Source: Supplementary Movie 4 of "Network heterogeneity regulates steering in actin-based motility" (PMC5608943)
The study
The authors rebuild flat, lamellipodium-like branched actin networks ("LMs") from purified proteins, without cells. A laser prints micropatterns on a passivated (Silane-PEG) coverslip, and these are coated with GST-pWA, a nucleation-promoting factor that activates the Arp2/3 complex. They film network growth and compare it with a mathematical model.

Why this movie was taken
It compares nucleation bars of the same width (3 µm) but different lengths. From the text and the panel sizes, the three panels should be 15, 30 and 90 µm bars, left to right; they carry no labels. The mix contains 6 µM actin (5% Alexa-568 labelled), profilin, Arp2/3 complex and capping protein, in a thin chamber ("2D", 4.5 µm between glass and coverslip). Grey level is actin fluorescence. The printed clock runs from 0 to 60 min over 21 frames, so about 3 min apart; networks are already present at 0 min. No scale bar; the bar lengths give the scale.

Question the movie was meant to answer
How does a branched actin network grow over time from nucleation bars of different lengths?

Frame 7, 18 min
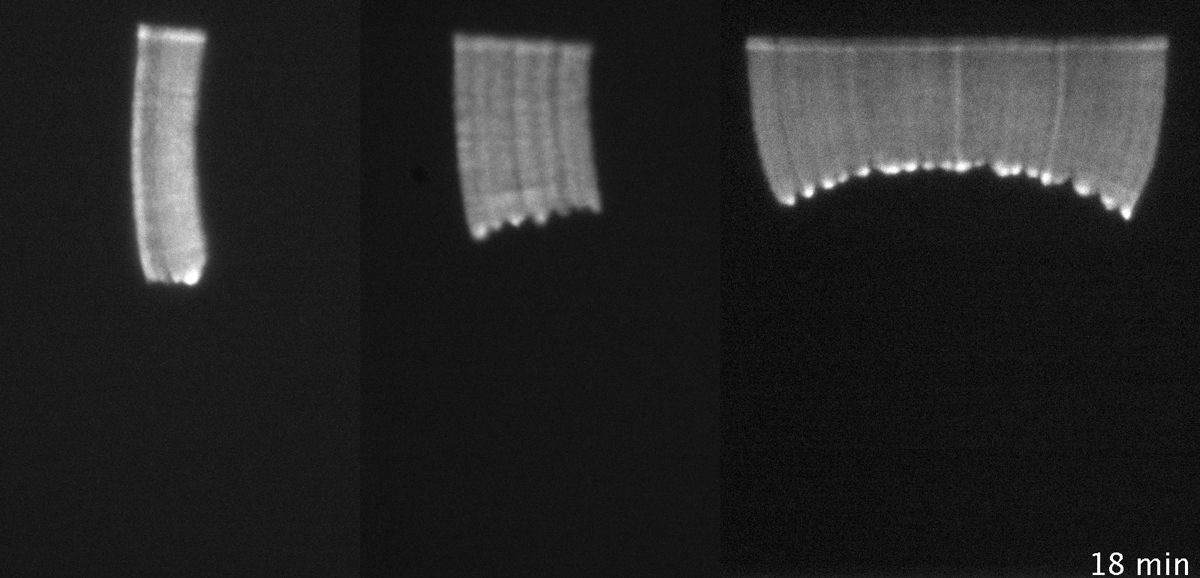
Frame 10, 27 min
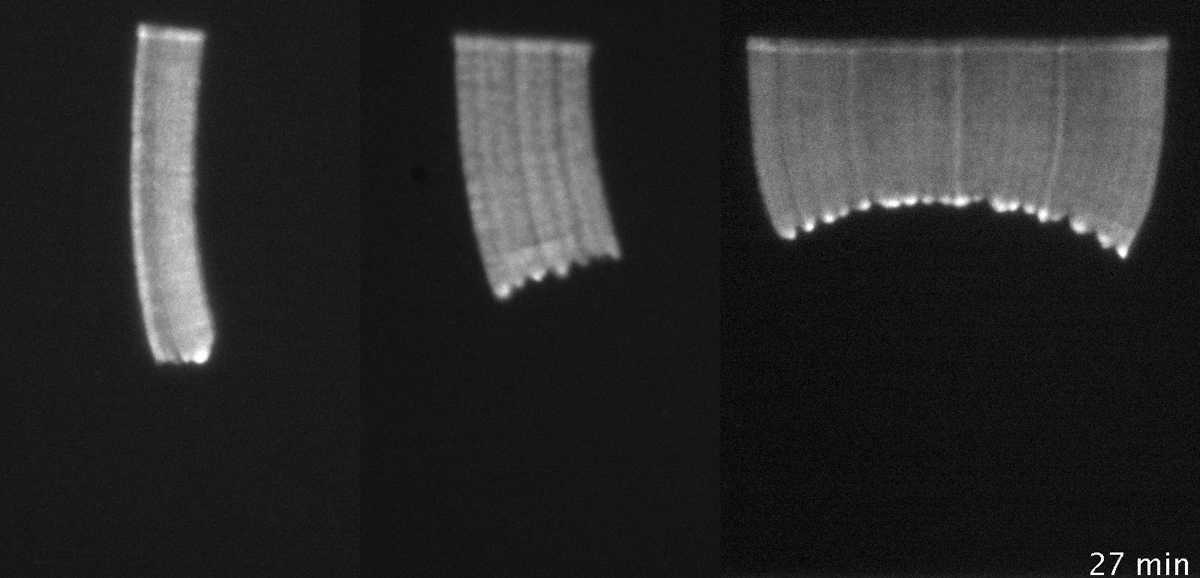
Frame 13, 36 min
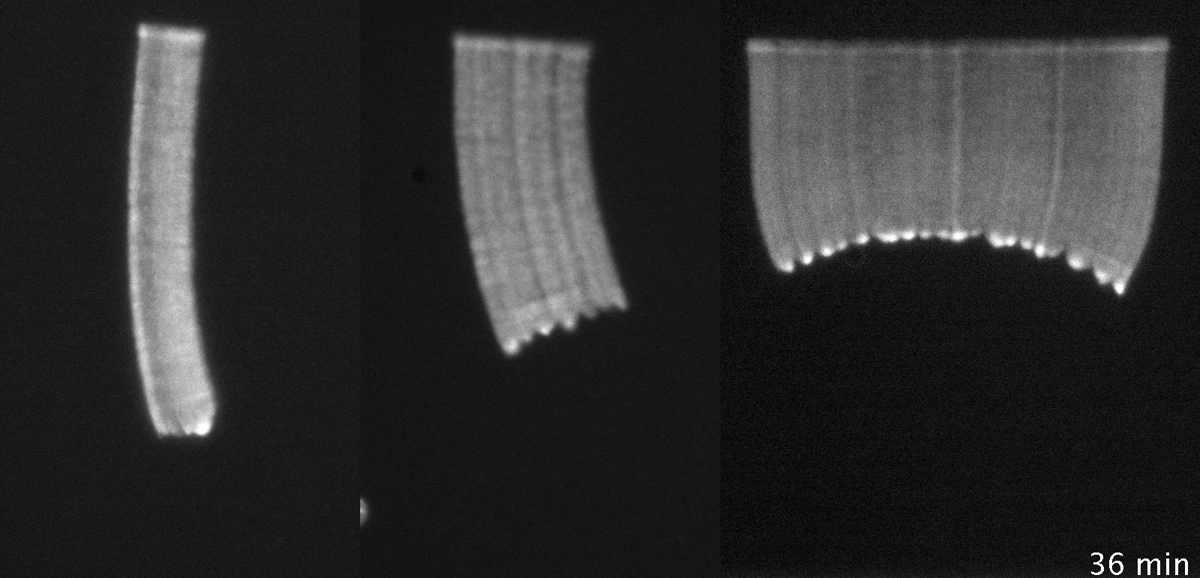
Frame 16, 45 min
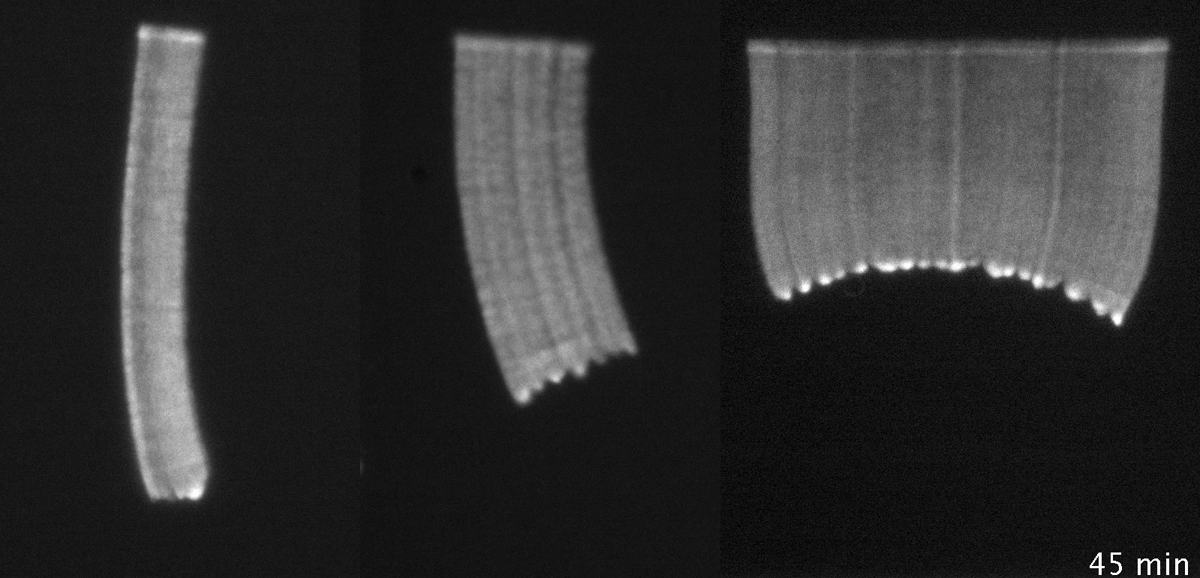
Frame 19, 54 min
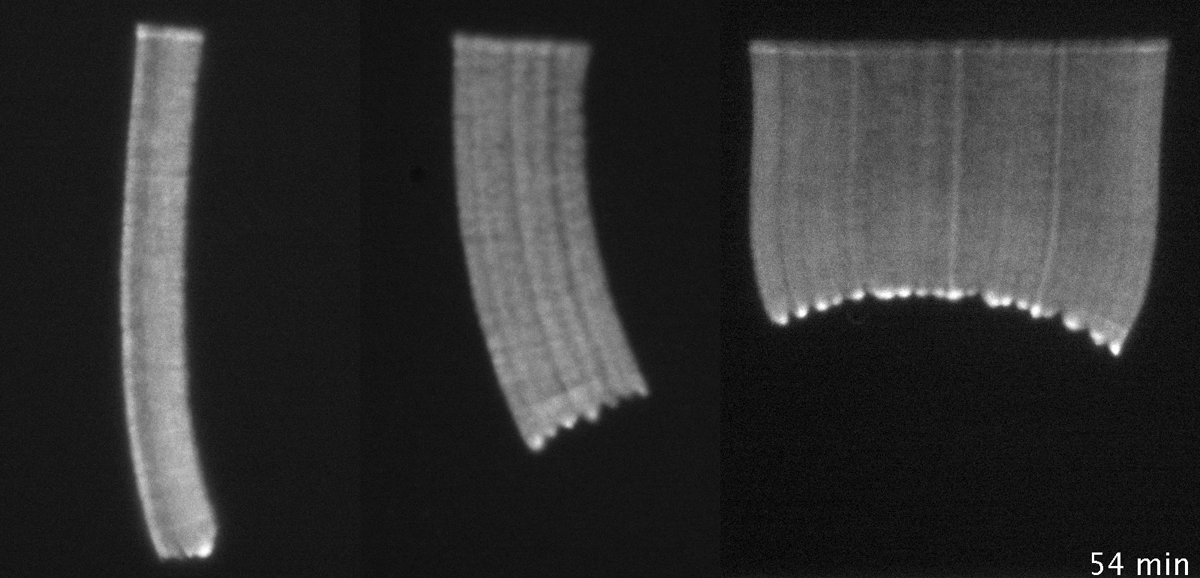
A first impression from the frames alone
Mesh density falls earlier and further than elongation speed, so material output falls most. By 18 min new mesh at the long centre is already about 20% dimmer, yet speed has barely changed. By 60 min brightness is down about 40% and speed about a third, so if brightness tracks filament mass, output per bar length is near 40% of its start. Denser networks are reported to grow faster in this assay (PMC6417862), so simple density control predicts that speed should follow density promptly. Inference: branching may be limited before barbed-end growth, for example by local loss of Arp2/3, while sparser mesh consumes less monomer and so buffers its own speed. Sideways compaction of old mesh would reduce the true difference.

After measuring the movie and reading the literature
Long actin sheet thins mid-bar, not at ends
In the one 90 µm-wide reconstituted actin sheet filmed, growth slowed everywhere over an hour, but new mesh became much thinner only in the middle, while the two ends stayed about nine-tenths as dense.

Several needed tests could not be run: there is only one 90 µm network, and neither force, Arp2/3 nor NPF was imaged. What follows is a description of that network with an inferred cause.

The first reader said that new mesh beside all three bars thins earlier and further than growth slows. Over the whole hour the opposite holds in 6 of 7 regions measured, and the seventh, the centre of the 90 µm bar, is a tie: speed and density both end near 0.63 of their start, and output near 0.4. Density does lead for a time in 3 of 7 regions: the centre and right flank at about 27 min, and the 15 µm bar at 9 min. In other movies, 0 of 7 usable short bars thin more than they slow. The inference that branching is limited before elongation loses its main support, though it is not excluded.

What is seen instead is spatial. In the 90 µm sheet the ends slow strongly but keep about 0.9 of their density, while the centre loses over a third. The ends/centre density ratio climbs from 1.03 to 1.45 as the speed ratio falls from 1.15 to 0.98. A second window puts the early speed excess nearer 1.4, so the output ratio may have been steady. Late speed still tilts from 7.0 at the left to 8.7 px/frame at the right. Marked centre mesh does not fade, so bleaching does not explain the gradient.

My preferred cause, at about 40%, is that diffusion feeds the ends better and that a long sheet moves nearly as one body, turning unequal supply into unequal density. Networks under load are reported to be slower and denser (PMC9328761, abstract only). Against this, mesh brightens after birth at centre as well as ends, and the stretch seen at the centre is not matched by dimming. Local Arp2/3 shortage is a close rival, because the supplement puts its supply at just what is needed.

The nearest paper opened is the source, PMC5608943. It explains slower long bars by monomer depletion at constant filament density. Its Fig. 2d shows the darker middle but nothing I read plots density over time or along the bar; supplementary figure pages were read as text, not viewed. Left as new is that time course, in one network. Cutting the sheet lengthwise between end and centre, and imaging labelled Arp2/3, would separate the two leading causes.

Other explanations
1. Local shortage of Arp2/3 (or capping protein) at the long centre lowers branching. FOR: the supplement estimates that Arp2/3 diffusive flux for a small bar is "exactly how much is needed", with an assumed D of 10 µm2/s. AGAINST: the authors judge consumption not significant; not needed for the loss of the speed bow. Untested: no Arp2/3 signal. About 30%.
2. Monomer shortage alone lowers both elongation and NPF-driven nucleation. FOR: centre slope 1.04. AGAINST: slopes 0.07-0.62 in the six other regions, with equal or greater slowing. About 15%.
3. NPF lost from the centre of the bar. FOR: bar ridge at centre 111 to 69. AGAINST: end ridges hardly change, 105 to 101 and 118 to 113, though the ridge is actin, not NPF. About 8%.
4. Bleaching, focus or display. AGAINST: same-field ends and marked old mesh hold their brightness; a non-linear display could still change the size of the effect. About 7%.

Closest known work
PMC5608943 (opened; source, nearest): same networks, slowing with time and bar length by monomer depletion; simulation of bar length at constant filament density. Left as new: the time course of density along the long bar.
PMC6417862 (opened, passages): same assay; denser spot patterns grow faster; without cofilin "actin density along the networks changed only slightly". The centre of this 90 µm bar differs (-37%).
PMC10152149 (opened, passages): bead comets in microwells limited by actin supply and ageing; Arp2/3 and capping protein judged not depleted. Different geometry.
PMC9328761 (abstract only): under load branched networks slow, become denser, component stoichiometry unchanged. Here load is only inferred.
PMC7148320 (abstract only): growth depletes monomers and binding partners in dense networks.
PMC6586355 (abstract only): networks sharing limited proteins.

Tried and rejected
Density falling further than speed as a general rule: fails in 6 of 7 regions here and 7 of 7 usable bars elsewhere. In several of those bars brightness rises while growth slows (Movie 3 close pair to 1.14-1.24). Bleaching: rejected by marked mesh. Sideways compaction as cause at the bar: width 425 to 415 px. Whole-panel mass: too sensitive to flicker and to the frame edge; not used. Background as free-monomer read-out: uninformative because of unknown offset. Right-end tip tracking failed on the printed clock; right-end mesh speed differs between checks, probably because the narrow search in a check missed the sideways motion seen in a check. Marked mesh at the right end born at 0 min appears to fade to 57, probably because it drifts out of the fixed window. A rising output ratio: not kept as a claim.

